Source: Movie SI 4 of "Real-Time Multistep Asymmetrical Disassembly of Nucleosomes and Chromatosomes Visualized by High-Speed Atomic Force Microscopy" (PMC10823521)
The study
The authors place single nucleosomes and related DNA-histone particles on bare mica in buffer and film them by HS-AFM, following the histone core and the two DNA arms. Particles are built in vitro from recombinant human histones on the 601 positioning sequence, with a long (200 bp) and a short (100 bp) DNA arm in the main construct.

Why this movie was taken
It shows a purified hexasome, a particle with one H2A·H2B dimer fewer than a full nucleosome, as a reference for identifying partially assembled particles. No fluorescent marker is used: colour reports height above the surface (dark blue low, orange-red high; numbers on the bar are presumably nm). The histone core is the tall compact body and the DNA arms are thin, low strands, which can leave the surface and become invisible. Single panel. HS-AFM was run at 1 or 2 frames per second; the rate for this movie, the scale and a clock are not given. Some frames may be repeated. Blank margins probably come from drift correction.

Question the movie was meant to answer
How do the histone core and DNA arms of a purified hexasome behave over time?

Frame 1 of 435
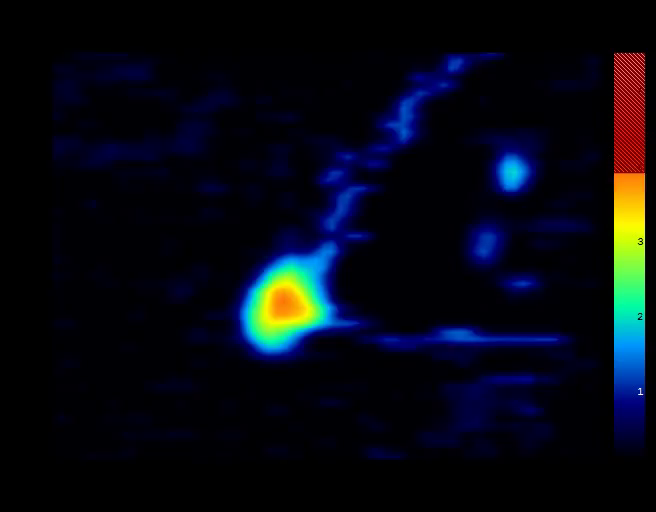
A hexasome is a nucleosome missing one H2A·H2B dimer: an (H3·H4)₂ tetramer and a single remaining dimer hold the DNA. In other work, a full nucleosome wraps about 147 bp and a hexasome about 110 bp, because losing a dimer frees roughly 35–40 bp on one side. That lengthens one arm and usually opens the angle between the arms. Histone-DNA contacts can break and re-form, while weak attraction to mica holds the particle flat yet lets it move. The experiment asks how stable this core is and how freely its arms swing, giving a reference for recognising partly assembled particles.

At this moment the hexasome is assembled, with a single compact core peaking at roughly 3.5–4 nm. One DNA arm, probably the long one, leaves the core and runs about 1 nm high to the edge of the field; its broken outline suggests that parts move or lift off between scan lines. The second arm probably leaves near the core's lower side, but it appears only as a thin streak along the scan direction, so its path is uncertain. Small separate bodies lie between and beyond the arms; they could be loose histones, DNA fragments or contaminants, and height alone cannot identify them as a lost dimer.

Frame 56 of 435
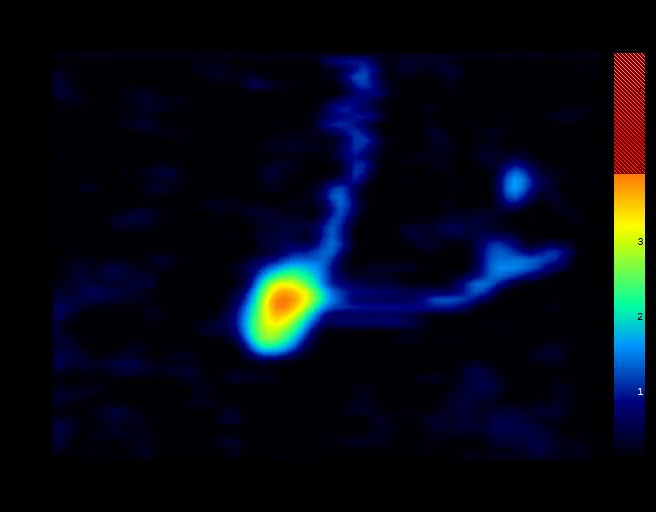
The hexasome keeps its core assembled while both DNA arms swing, as expected if thermal motion moves weakly adsorbed DNA and the remaining histones hold the wrapped segment. The long arm first tilts toward the other arm and, for most of the interval, lies against the upper of the two small bodies, reaching the lower one too before it lets go and swings back nearly upright. This repeated contact suggests weak, reversible sticking. The bodies stay put as the arm comes and goes, so they are probably stuck to the mica rather than carried on the DNA.

The second arm is now confirmed: once only a streak, it settles enough to be traced as a curved strand from the core, then shifts upward until its outer part lies over or beside the lower body, which may be pinning it. Its faint, streaked stretch near the core is probably still moving during the scan.

The core peak dips briefly to about 3 nm, then recovers to nearly 4 nm. That could be a reversible rearrangement or a tracking fluctuation, but gives no evidence of lasting histone loss.

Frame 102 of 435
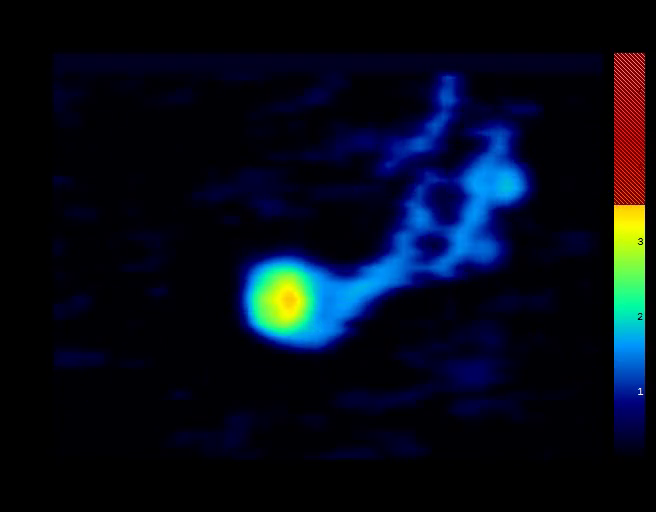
The hexasome's DNA arms go from spread apart to lying side by side, and its core becomes smaller as they join. The long arm first swings back onto the stationary bodies, while the second arm leaves the lower body, returns and bends away again. The long arm then stands free, and a strand from the core's lower side, probably the second arm, takes over both bodies; during this blurred exchange the arms cannot be told apart with certainty. The bodies stay put whenever DNA leaves them, supporting attachment to mica.

The arms next swing together and merge near the core into a broad band, separating farther out, where thin links outline small gaps: crossings, brief contacts, or one strand caught in two positions during a scan. Close approach of charged DNA probably needs ions or histone tails to screen repulsion, but mica could simply hold both arms there.

In the scan in which they merge, the core, until then steady near 3.7 nm, falls to about 3.3-3.4 nm, its tall region shrinks by about a fifth, and a low shoulder appears where the DNA exits. The stationary bodies do not lose height in the same way, so a general change in tip tracking is unlikely. Partial unwrapping could explain the smaller core, the shoulder and the new arm angle together; an arm lying against the core is also possible, and dimer loss is not shown.

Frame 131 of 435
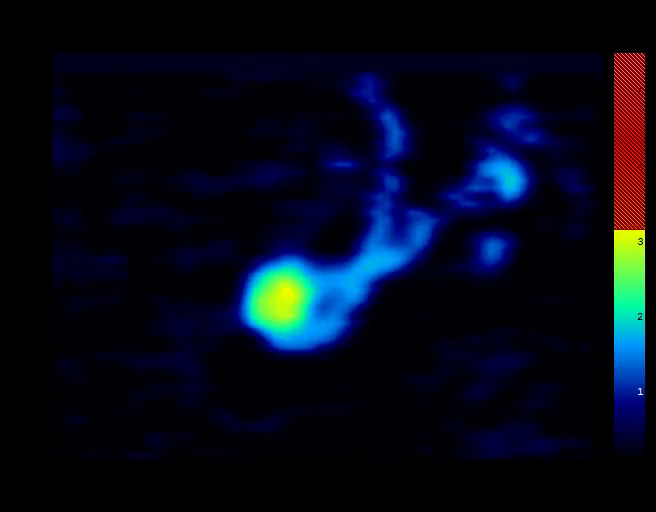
The hexasome's DNA arms remain together near the core while their outer parts keep moving, so the two arms form a Y. The second arm leaves the upper stationary body, runs almost parallel to the long arm, then touches that body, lets go and approaches it again. This repeated contact suggests weak, reversible sticking. The thin links farther out shift and vanish, which argues against a fixed bridge there, whereas the joined stretch near the core persists. That stretch could be a crossing or two strands held side by side by mica, ions or histone tails.

The DNA exit is now clearer: a small gap opens beside the core, between an upper strand and one curving around its lower edge. The earlier shoulder is therefore probably DNA, at about 1.5 nm, perhaps a segment loosened from the histones. The core peak dips from about 3.5 to 3.1 nm, within its earlier fluctuations, and the core stays compact, so dimer loss is not shown.

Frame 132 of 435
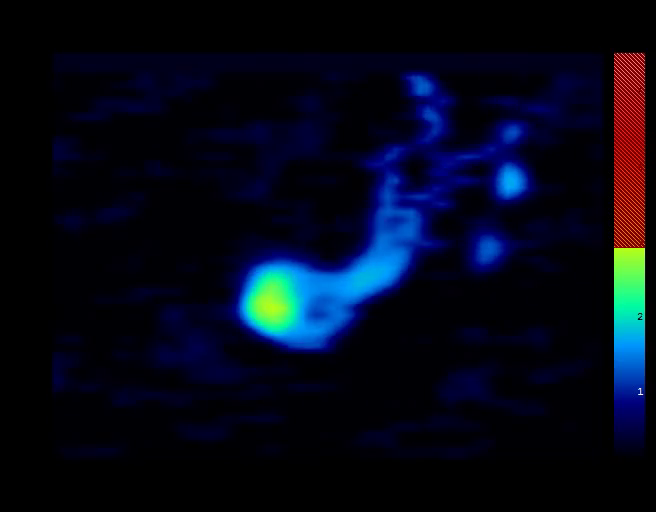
The hexasome's core loses height on its DNA-exit side within a single scan: the part standing above 2 nm shrinks by about 30% and its peak falls from about 3.1 to 2.9 nm, the lowest noted so far, while the small gap beside it persists. DNA peeling off the histones there, perhaps with histones shifting or leaving, would lower exactly that side. The lower stationary body keeps its height, so a general change in tip tracking is unlikely, but a slight tilt could look the same. One scan cannot show that the change lasts or that a dimer has gone.

At the same time the second DNA arm lets go of the upper stationary body and swings in beside the long arm, nearly closing the Y. The body shrinks back to a compact spot and drops from almost 2 to about 1.6 nm, so its extra height and hooked outline were probably DNA lying on it. Short streaks along the scan direction now fill the space between arm and body, as expected if the freed end is moving faster than the scan can trace it. The long arm's outer part also bends toward that side, so some streaks could be its own.

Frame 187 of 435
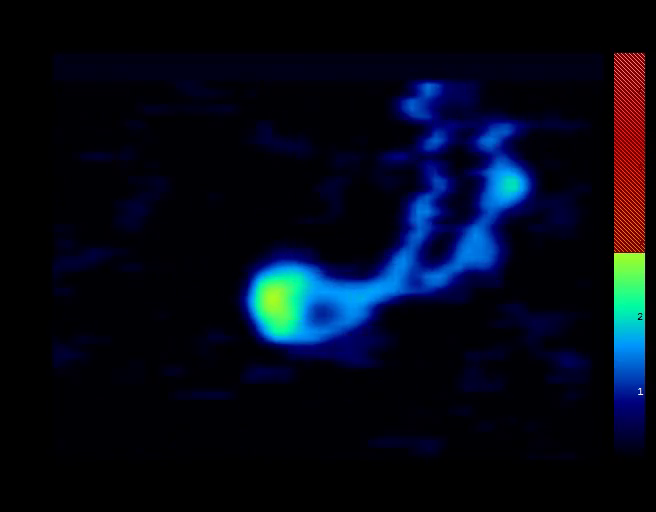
The hexasome's core stays small: its peak holds near 2.7-2.9 nm and its tall region does not regain its former area, so the drop from 3.5-4 nm now looks sustained. The stationary bodies have not shrunk, which argues against a change in tip tracking. Lasting unwrapping, flattening, or loss of the remaining H2A·H2B dimer to leave a tetrasome could explain it. In a companion movie, apparently of a purified tetrasome, the core is mostly about 2.1-2.6 nm high, its arms lie side by side and a loop can open beside it, so this particle now resembles one. No dimer is seen leaving, so its loss remains unproven.

The gap at the DNA exit fills, then reopens, so that DNA moves reversibly.

The second DNA arm first appears as fragments beside the lower body and passes clear of both bodies, then is caught by them and runs through both and a little beyond the upper one for the rest of the interval. The upper body rises from about 1.6 to 2 nm, as expected with DNA lying on it. Two weak contacts probably hold better than one, since both must release together; positively charged histones could do this, but the bodies' identity remains unknown. The long arm, without such anchors, keeps shifting and breaking up, while the joined stretch near the core persists.

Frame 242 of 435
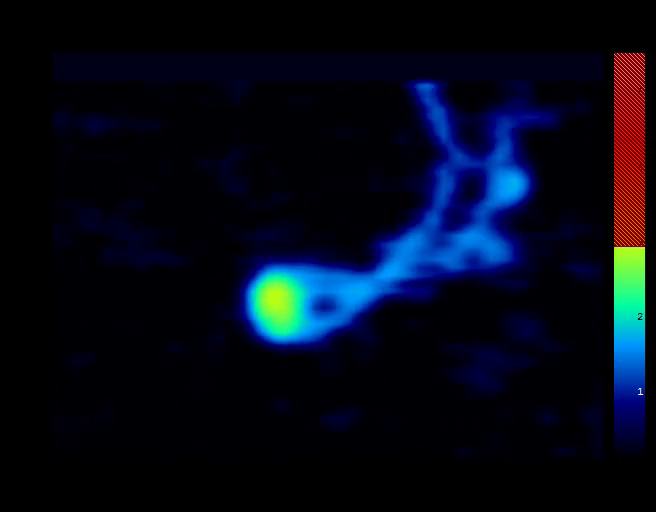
The hexasome's second DNA arm proves only reversibly caught by the stationary bodies. It first shifts off the lower body while still reaching the upper one, then breaks up until only a thin thread touches the lower body, and then lies on both again. Later both bodies stand alone while the two arms crowd together in a ladder-like tangle, and the arm once more returns to them. The bodies have not moved, which fits repeated weak sticking to mica-bound material. The arm now seems to pass beside the upper body rather than over it, which could explain why that body is down to about 1.6 nm. A thin new link joins the arms farther out; similar links came and went, so it is probably a brief crossing or a strand caught mid-motion.

The joined stretch near the core persists throughout and once rises to nearly 2 nm, favouring overlapping strands. The gap at the DNA exit narrows and reopens. The core peak stays near 2.6-2.9 nm, while its tall region shrinks by about a third when the arms crowd together and then recovers. The core therefore fluctuates in this lower state, with no sign of lasting further histone loss.

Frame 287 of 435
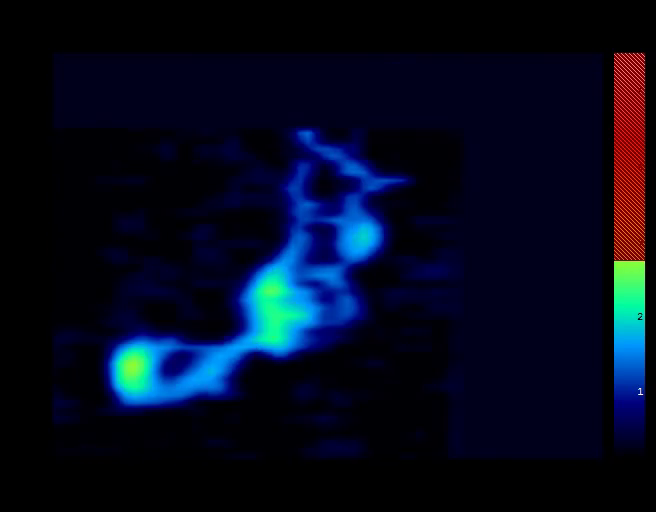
A mobile body, probably protein, appears on the hexasome's DNA and stays there, the first clear change in composition. On the side of the core away from the arms it first shows as a brief streak, then as a compact spot about 2.1 nm high close to the core. That spot then disappears as an elongated body about 2.6 nm high appears on the joined DNA right beside the core. It next sits where the arms divide, and finally spreads along the long arm and toward the second. The stationary bodies remain, so they are not its source. A positively charged histone could bind and slide or hop along DNA like this, but its identity and the link between sightings are inferred.

The core's tall region meanwhile shrinks: by about a fifth when the free spot appears, and to roughly half its earlier area once the body reaches the fork, apart from one brief recovery, while the gap beside it widens and the peak stays near 2.7 nm. DNA may be loosening, or histones may be leaving the core. The early separate spot favours an outside arrival; the body's first position beside the core and the core's shrinkage favour transfer along the DNA. In a companion movie a nucleosome core splits into two bodies linked by paired DNA with no visible arrival, so both routes remain possible.

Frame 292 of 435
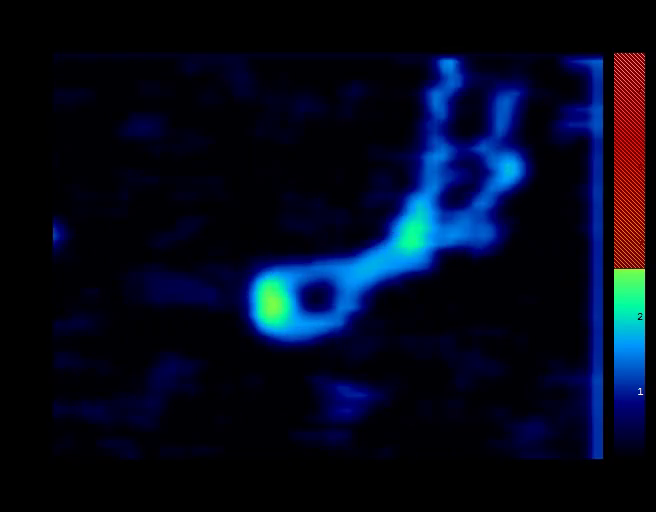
The body that landed on the hexasome's DNA is still bound where the two arms divide, but it is now smaller. Its broad mass, about 2.5 nm high and spreading toward the second arm, has contracted to a narrow spot of about 2.2 nm. Its earlier breadth may have come from motion during the scan or DNA bunched around it; partial release of protein is also possible. The core and both stationary bodies shift together, so the scan area moved and the particle did not travel. The record is otherwise frozen until this one step, so the speed of the change is unknown.

The core remains compact at about 2.6 nm, and the gap beside it is now a clear, rounder opening enclosed by two DNA strands that meet farther out. This supports a DNA loop at the exit, with no sign of further histone loss. The slanting link between the outer arms has gone, leaving them nearly parallel, while the upper stationary body falls from about 1.9 to 1.6 nm, probably as DNA shifts off its top.

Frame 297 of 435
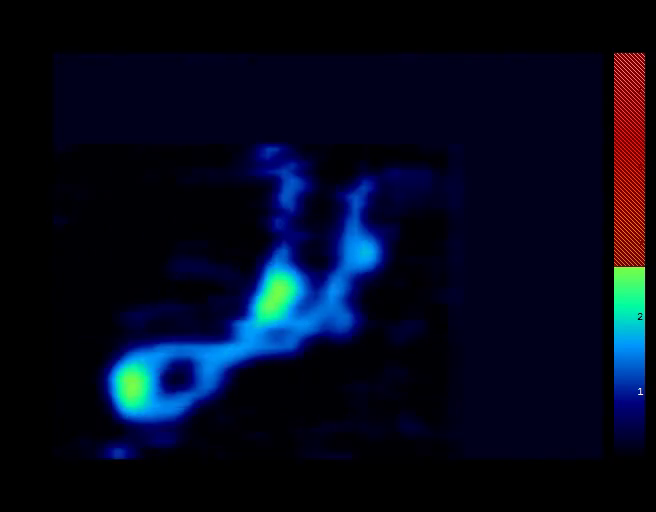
The body on the hexasome's DNA shifts outward from the fork onto the base of the long arm while staying bound. Relative to the core and stationary bodies, it has moved a short way along that arm, which fits a protein sliding or hopping on DNA, though one step cannot separate these or exclude the DNA bending beneath it. It is broader and back to about 2.6 nm, almost as tall as the core, so its earlier shrinkage probably reflected reorientation or motion during the scan, not lasting protein loss.

Just beneath it, a small gap opens in the joined DNA. This supports two strands lying side by side there, perhaps less tightly held now that the body has moved off the junction. The second arm runs continuously through both stationary bodies, while the long arm beyond the mobile body is broken up, so it is probably still moving. The cross-links between the outer arms have gone, as expected for brief contacts. The core and its exit loop persist, with no sign of further histone loss.

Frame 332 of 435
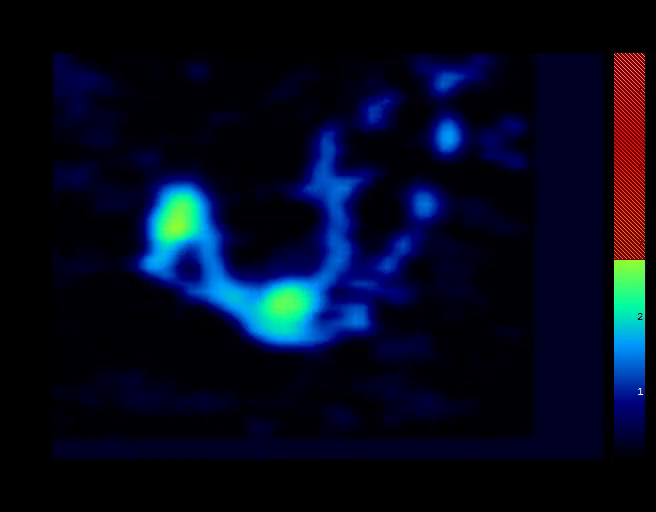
The whole hexasome turns on the mica, carrying the mobile body with it. Until late in the interval, this body jitters between the fork and the base of the long arm, stretching, contracting and once breaking into streaks, so its outward shift noted last time was not sustained. Meanwhile the second arm leaves both stationary bodies, then returns to them.

Then the core and body both change position relative to the stationary pair, whose spacing is unchanged, and the joined DNA between them now slopes the opposite way. The body's travel with the DNA strongly supports binding there rather than to mica. It may clamp both strands, since they still diverge from it: one as a long curve, the other as a short stub with fragments reaching toward the lower stationary body. Which arm is which is now uncertain. Weak surface contacts probably gave way thermally, although tip pushing could contribute.

The exit loop turns with the core, its opening smaller, and the core still peaks near 2.6–2.7 nm, showing no further histone loss.

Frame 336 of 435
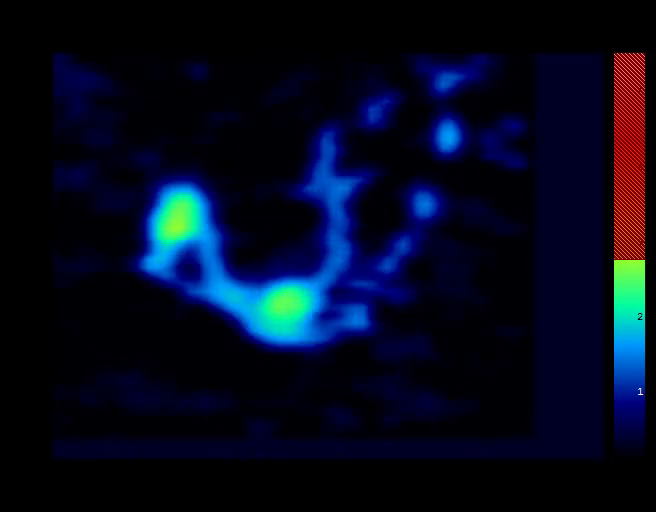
The hexasome shows no change over this interval. The core, its exit loop, the mobile body on the joined DNA and both stationary bodies keep the same positions and heights. Even the broken fragments of DNA reaching toward the lower stationary body are identical from frame to frame. Loose DNA that is moving during the scan should not repeat so exactly, so this is almost certainly one scan shown several times, and it says nothing about whether the turned arrangement is stable. Whether the mobile body really clamps both DNA strands, and which arm is which, has to wait for the next new scan.

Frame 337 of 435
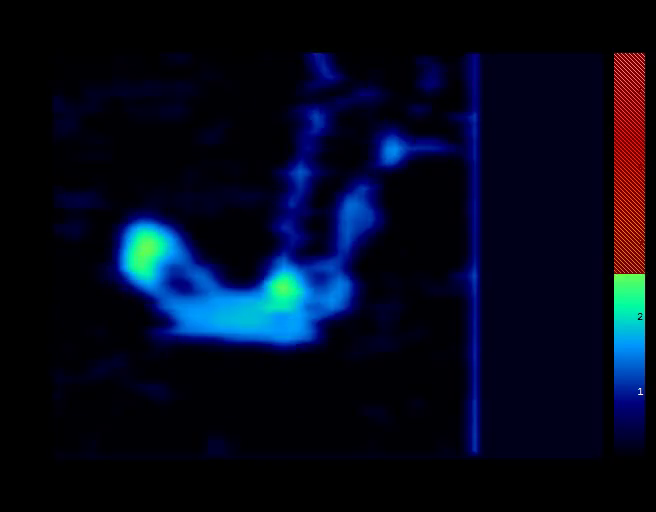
The hexasome swings again on the mica, and this new scan shows that its turned arrangement was not fixed. Measured against the stationary pair, the mobile body moves toward the lower stationary body while the core shifts less. Core and mobile body stay about equally far apart, so the joined DNA pivots as a linked unit, supporting the idea that the body is bound to it.

That DNA is now a broad band about 1.7 nm high with ragged edges along the scan direction, and the mobile body ends abruptly against it. Both were probably moving mid-scan, so the body's smaller size does not show protein loss.

Two strands still diverge at the body, which fits a clamp or simple crossing. The former stub and fragments now form a small loop and a path to the lower stationary body; this is probably the second arm, caught again. The other strand is thin and broken. The core and exit loop persist, peaking near 2.5 nm, a dip too small to show histone loss.

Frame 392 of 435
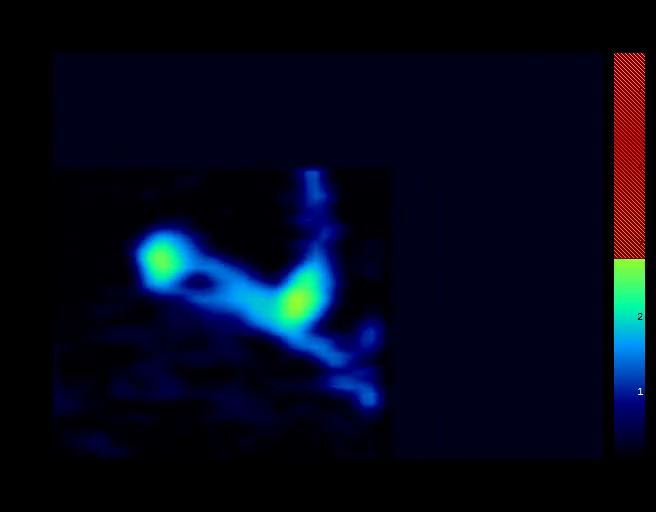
The hexasome's second DNA arm comes free of its bent path to the lower stationary body and straightens away from the mobile body, its end passing below that stationary body. The catch was therefore again temporary; the lower body flattens to about 1 nm, so its extra height was probably DNA lying on it. The core and mobile body also shift relative to the stationary pair but stay joined, supporting stable attachment of the mobile body to DNA. Both arms still diverge there, as expected for a clamp or crossing.

The exit loop is the most dynamic part: it enlarges, shrinks, opens widely as the joined stretch shortens, then closes again. The paired strands can thus separate and come back together without lasting unwrapping. The core briefly looks two-lobed, probably because it moved mid-scan, then is compact again near 2.6 nm, so dimer loss is not shown. The mobile body, stretched toward the upright arm, now reaches about 2.7 nm, matching the core, so its earlier small size was not lasting protein loss.

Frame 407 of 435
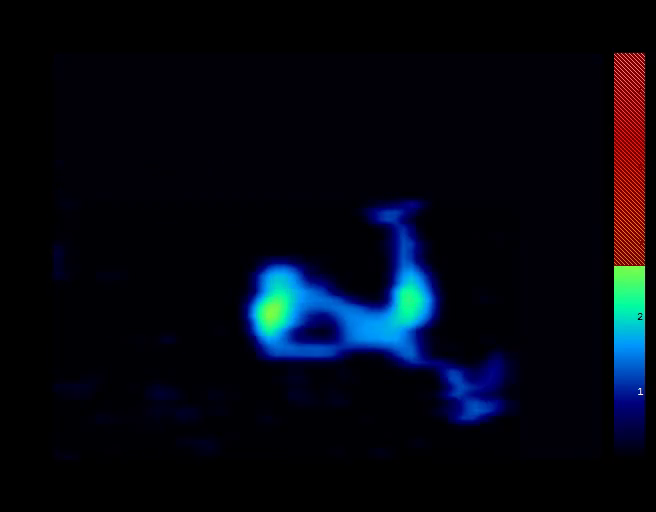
The hexasome's two DNA strands unzip from each other near the core, so the exit loop grows into a wide opening while the paired stretch shortens. The core and mobile body stay about equally far apart, so the opening probably comes mainly from separated strands, although some DNA could also have peeled off the histones. The core fits either reading: it lengthens over the last two distinct scans and ends with a peak near 2.5 nm beside a lower lobe. This recurrence makes my earlier explanation, motion during the scan, less convincing; loosened DNA or shifted histones are possible, but dimer loss is not shown.

The mobile body drops from about 2.7 to 2.2 nm and now lies along the base of the long arm, while the second arm leaves the joined DNA beneath it. It therefore need not clamp both strands, as I suggested; sliding or reorientation could explain the change. The second arm breaks up, then reappears as a thin path ending near the lower stationary body, still mobile.

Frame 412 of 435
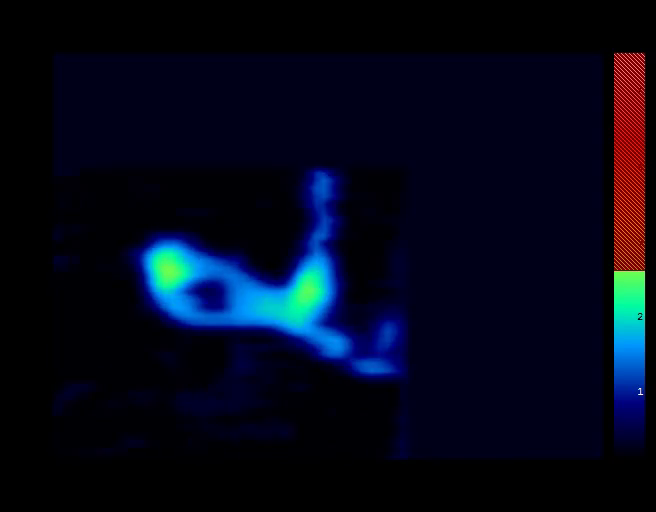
The hexasome's core pulls back into one compact body, so the lengthened, two-lobed shape noted last time was reversible and gives no sign of lasting histone loss. Its peak is still near 2.5 nm. The former lobes could have been a core caught moving during the scan, or DNA briefly loosened and then rebound; a single new scan cannot decide. The exit loop remains open but slightly smaller, and its lower strand is thicker, perhaps because the DNA lies more steadily there.

The mobile body regains height, from about 2.2 to 2.5 nm, and now spans the base of the long arm and the end of the joined DNA, which itself rises to about 2 nm beneath it. This fits a bound protein sliding or reorienting at the fork. Renewed contact with both arms is possible, so a clamp is again plausible but unproven. The second arm's base is clearer, though it still breaks up farther out. The particle's large apparent jump is mostly a shift of the scan area.

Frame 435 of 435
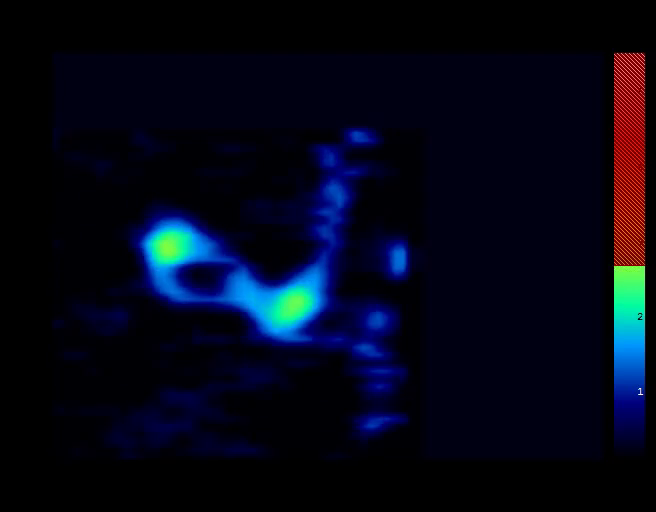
The hexasome ends with one compact but much reduced core while its DNA keeps moving. The second arm first settles into a continuous strand hooked toward the lower stationary body, then breaks into fragments passing below that body and finally into short streaks along the scan direction. It has therefore probably come loose again and is moving faster than the scan can trace.

The mobile body moves from the base of the long arm back to the fork. It is about 2.3 nm high for most of the interval, a little lower than the core, and regains about 2.5 nm at the end. The core-to-body distance hardly changes as the DNA between them tilts relative to the stationary pair, supporting lasting attachment to the DNA. A clamp or a sliding protein remains possible.

The exit loop narrows and then widens, its upper strand briefly interrupted, but the core returns to a rounded shape. Overall, the movie shows a persistent core with mobile arms and reversible strand separation. The core has nevertheless fallen from 3.5-4 to about 2.6 nm, and its area above 2 nm is only about a quarter of that at the start. That fits loss of the remaining dimer with DNA unwrapping, but no dimer is seen leaving, so dimer loss is not proven.

